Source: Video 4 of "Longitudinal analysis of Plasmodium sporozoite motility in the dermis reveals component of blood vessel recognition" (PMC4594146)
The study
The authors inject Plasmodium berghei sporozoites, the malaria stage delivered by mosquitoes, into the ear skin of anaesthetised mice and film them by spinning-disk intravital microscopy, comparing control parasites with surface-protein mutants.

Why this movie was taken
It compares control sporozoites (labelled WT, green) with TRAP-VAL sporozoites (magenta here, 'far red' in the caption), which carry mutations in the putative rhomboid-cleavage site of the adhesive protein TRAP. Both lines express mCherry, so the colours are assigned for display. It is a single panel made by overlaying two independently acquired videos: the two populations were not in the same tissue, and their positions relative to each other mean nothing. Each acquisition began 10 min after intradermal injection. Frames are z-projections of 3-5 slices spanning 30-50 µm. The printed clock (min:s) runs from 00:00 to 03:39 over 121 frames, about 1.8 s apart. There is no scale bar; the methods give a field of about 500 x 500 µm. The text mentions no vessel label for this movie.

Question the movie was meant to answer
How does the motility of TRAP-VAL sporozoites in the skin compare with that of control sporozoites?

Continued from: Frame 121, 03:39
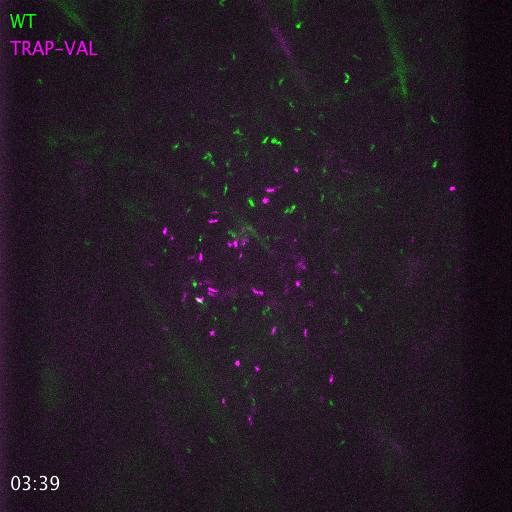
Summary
Plasmodium sporozoites glide through the dermis using an actin-myosin motor that, in other work, pulls TRAP adhesions rearward. Cleavage of TRAP by a rhomboid protease is then thought to release the grip. At 00:00 control sporozoites are already widely spread, while TRAP-VAL sporozoites are mostly crowded together. Within 5 s around ten controls glide at about 2 µm/s. Throughout the movie controls alternate such runs with pauses, pivots and hairpin bends (01:42, 03:15), reaching about 3 µm/s at 01:13, 03:15 and 03:39. About a quarter of the controls visible at the start never leave their places.

Roughly 60-70% of the TRAP-VAL cells visible at the start keep their places for 3 min 39 s. A minority move, commonly at 0.5-1 µm/s, with faster runs such as 1.4-1.5 µm/s around 01:02-01:13 and 1.7 µm/s up to 01:24. One mutant can be followed leaving the lower crowd around 00:53, turning back at 01:57, passing a fixed neighbour at 02:37 and gliding off by 03:04. The mutant motor therefore works and can be sustained, but the population travels less. Late adhesion release is a plausible reason, but neither cleavage nor adhesion is visible. The focal or tissue shift at 03:34 makes controls appear and vanish without migrating, and movement in depth is hidden by projection throughout.

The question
TRAP-VAL sporozoites move less often than controls, and usually more slowly, but are not paralysed. Comparing 00:00, 00:43, 01:24, 03:04 and 03:39 shows this best: many mutants in the crowd occupy the same positions in every frame, while many controls are rearranged. In a rough automated tracking of both recordings, about 22% of control steps but 9% of mutant steps exceeded 0.5 µm/s over 9 s; 8% and 2% exceeded 1 µm/s. Among the moving steps the medians were close (0.9 and 0.8 µm/s), so the main difference is how often cells travel. The 00:05 interval shows the contrast in seconds, and 01:24 shows a mutant approaching control speed.

The movie answers the question partly. The difference in motility is clear for these two recordings, but it is one pair from different tissues. Another TRAP-VAL recording of the study (Video 6) also mixes cells that hold their places with cells that leave, but lacks the dense crowd, so the crowding may come from the injection. Dead or damaged parasites cannot be excluded. The cause, and whether fewer mutants reach vessels, are not shown.

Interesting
1. The mutants seem to split into a fixed majority and a motile minority. On glass, in other work, only slightly more mutants than controls were non-motile, most carried excess TRAP on their surface, and residual cleavage by another protease was proposed (PMC3406075). The fixed majority here could therefore be tissue exposing the defect, uneven residual cleavage, or injury. I am fairly sure of the split but not of its cause. Tracking every cell with a viability dye, then staining for surface TRAP, would separate these.

2. Sporozoites of both lines can bend or pivot with little travel (control at 00:34, TRAP-VAL at 03:04). One attached end may act as a hinge for reorientation. Bending, waving and pendulum-like movements are reported for these mutants on glass (PMC3406075). I am confident about the controls, less so about the mutants, where two cells can mimic one, as at 01:57. Fast volumetric imaging with labelled TRAP and matrix could locate the attachment.

3. Two controls meet around 03:04 and remain in contact to the end, although others separated easily (01:13, 02:15). They may adhere to each other or share a matrix pocket. My confidence is low, because projection can superimpose cells at different depths. Two-colour control parasites imaged in 3D, in skin and in uniform gels, would test whether contacts last longer than chance.

